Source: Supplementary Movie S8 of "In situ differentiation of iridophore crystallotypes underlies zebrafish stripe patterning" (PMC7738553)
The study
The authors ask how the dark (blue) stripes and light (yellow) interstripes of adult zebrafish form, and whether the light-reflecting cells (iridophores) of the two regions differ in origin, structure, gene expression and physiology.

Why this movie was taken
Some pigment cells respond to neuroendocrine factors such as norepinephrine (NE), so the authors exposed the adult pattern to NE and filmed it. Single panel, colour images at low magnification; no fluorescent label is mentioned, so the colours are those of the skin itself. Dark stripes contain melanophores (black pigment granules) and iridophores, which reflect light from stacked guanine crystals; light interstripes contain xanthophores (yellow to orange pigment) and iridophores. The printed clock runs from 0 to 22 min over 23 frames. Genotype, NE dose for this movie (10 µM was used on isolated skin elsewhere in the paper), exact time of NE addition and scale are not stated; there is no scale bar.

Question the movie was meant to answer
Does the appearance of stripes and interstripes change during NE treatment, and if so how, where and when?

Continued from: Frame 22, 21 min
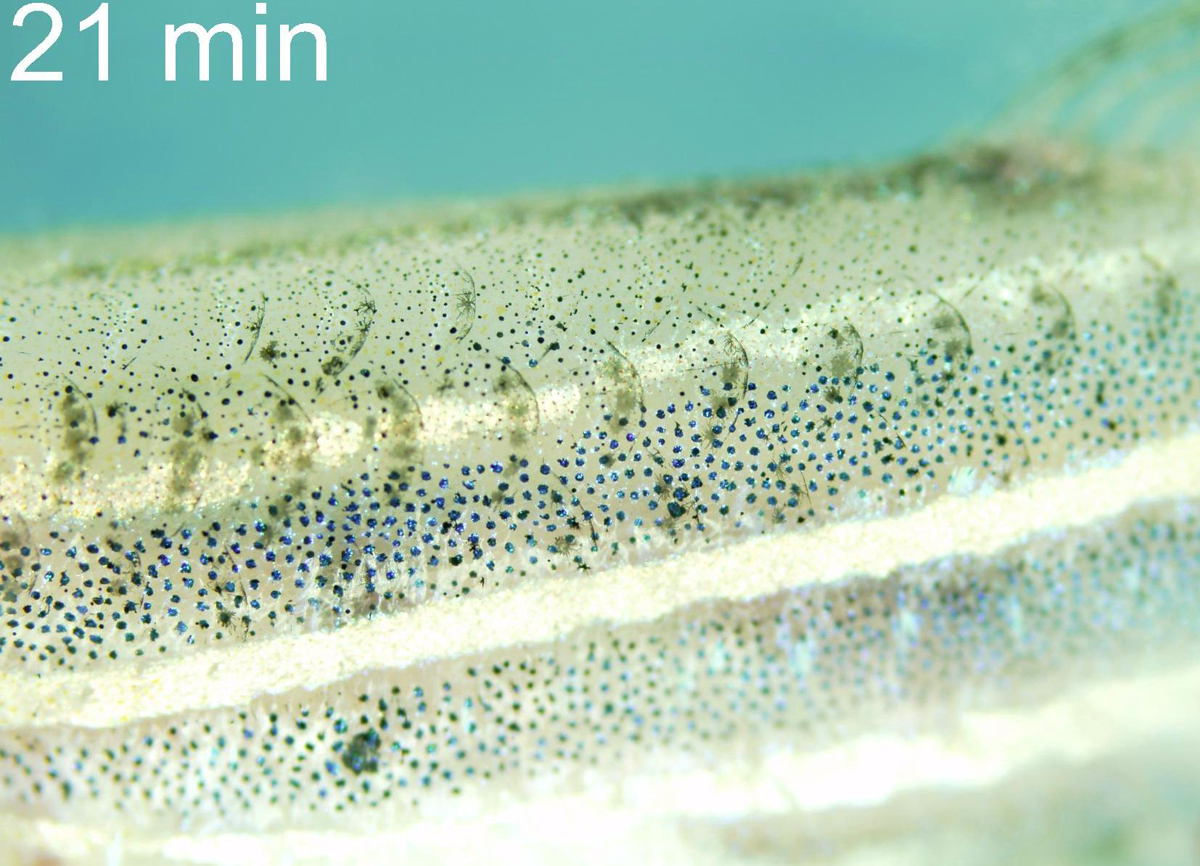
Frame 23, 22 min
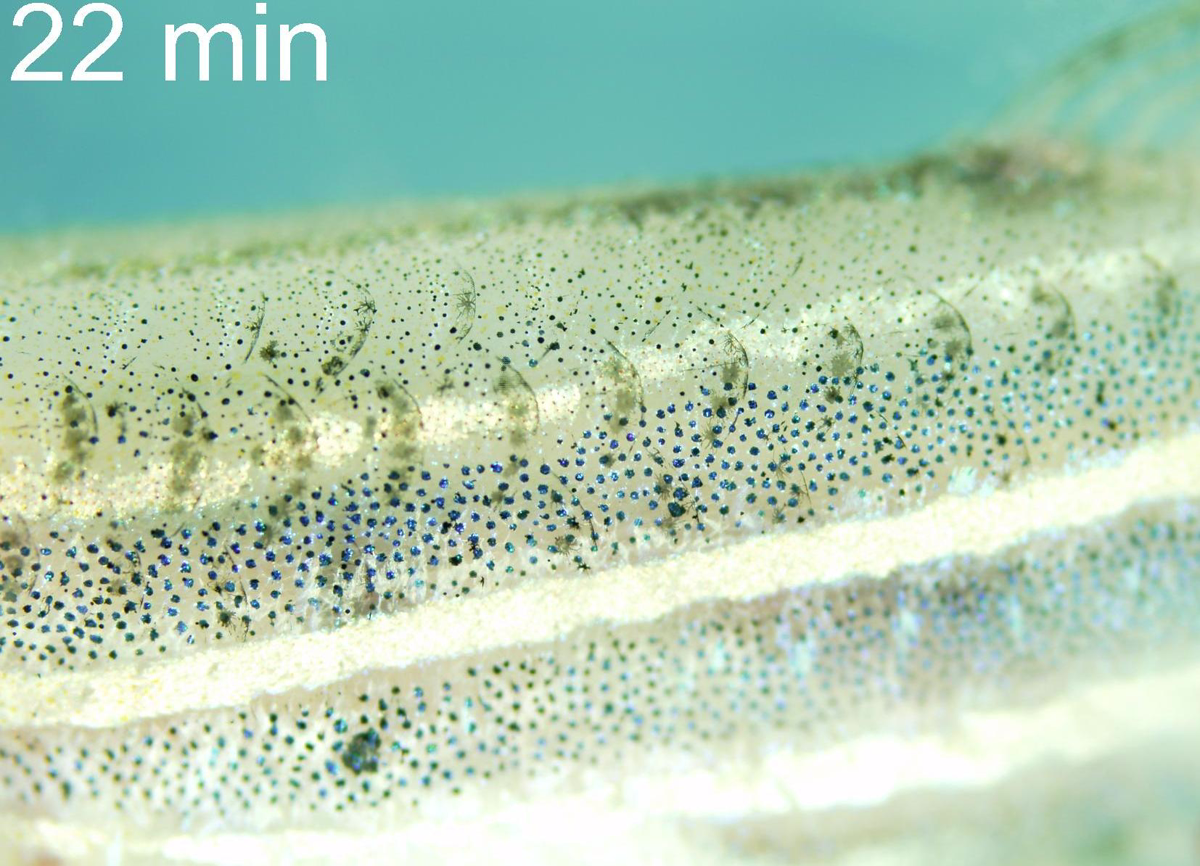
The stripe melanophores hold their aggregated plateau. From 21 to 22 min their islands keep almost the same size, shape and neighbours, so inward transport or central retention of melanosomes is probably still winning, with no sign of redispersion by the end of the movie.

The star-shaped, thin-armed cells are also unchanged. Many lie along curved scale margins, look brownish and lack blue glints, so they are probably scale melanophores above the stripe. The spikes that fringed the upper stripe's dorsal edge at 6 min have almost all gone into compact islands, which supports reading them as melanosomes in transit.

Stripe iridophores keep their blue to blue-green glints on the islands, and the interstripe sheet stays bright, carrying fewer and smaller yellow xanthophore spots than at 0 min. Across the movie, then, stripes change strongly, the lower stripe mostly within six minutes and the upper stripe's middle over about fifteen, while interstripes respond through their xanthophores with no visible iridophore change. Melanosome aggregation explains most of the lightening; an early shift in stripe iridophore reflection is supported in some cells, but yellow glints are not resolved here.

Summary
The zebrafish flank changes appearance by moving pigment, and probably crystals, within cells that stay in place. At 0 min, stripe melanophores hold melanin as a nearly continuous absorbing layer, against which iridophores reflect blue-violet. During NE treatment the melanosomes move inward: gaps open by 1 min and the lower stripe is largely broken into islands by 6 min. The upper stripe's crowded middle is slower, still about seven-tenths covered at 6 min, under half at 9 and one-fifth at 15, with a near-plateau at 21 to 22 min and no redispersion. Dorsal scale melanophores also condense, although some cells and patches stay broad. Xanthophore spots in the anterior central interstripe shrink and fade within about six minutes, and those in the dorsal light band by about 12. In zebrafish, NE-like signals lower cAMP and favour dynein-driven aggregation of melanosomes (PMC11161791), and epinephrine aggregates xanthophore carotenoid droplets (PMC5342826); both probably act here. Stripe iridophore glints drift from violet toward blue and blue-green, and some reflectors turn violet to cyan in the first four minutes.

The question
Yes. Stripes lighten from a dark sheet to compact, blue-glinting islands on pale skin, the lower stripe mostly by 6 min and the upper by about 15 to 18. Interstripes change less: xanthophores lose their spread yellow, while the iridophore sheet stays bright. Contrast therefore falls from both sides, as the frames at 0, 6, 12 and 22 min show. Melanosome aggregation is evident and xanthophore aggregation likely. An early stripe iridophore shift is supported because some reflectors, and glints still on dark melanin, gain green relative to red, which uncovered beige skin would not cause. In isolated zebrafish scales NE tilts and spreads the crystals, turning iridophores from blue to yellow (PMC11161791); here that end colour cannot be told from the beige background. Near-saturated interstripes could hide a subtle iridophore shift, and the whole image, water included, brightens by about a quarter. Without an untreated control or a stated time of NE addition, attribution to NE and the true delay remain open.

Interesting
1. Scale-margin melanophores: brownish, branched cells along scale edges stay spread while most neighbours condense (6 to 22 min). They may have fewer adrenergic receptors or be a distinct population. I am fairly sure they persist, unsure why. Test receptor expression, and apply NE or cAMP-lowering drugs to isolated scales.

2. The broad anterior lower-stripe patch: it does not contract after 12 min despite compact neighbours. It could be insensitive melanophores, several overlapping cells, or deeper pigment. Its persistence is clear; the cause is a guess. Confocal depth imaging and repeat dosing after washout would help.

3. Xanthophore spots: interstripe spots fade by 6 min and a few compact ones stand out again after 12 min, whereas some dorsal yellow spots appear as melanin withdraws from over them. The fading is clear, its cause probably carotenoid aggregation; the later sharpening is a weaker finding. Film carotenoid autofluorescence during NE in fish lacking melanin, with a vehicle control.

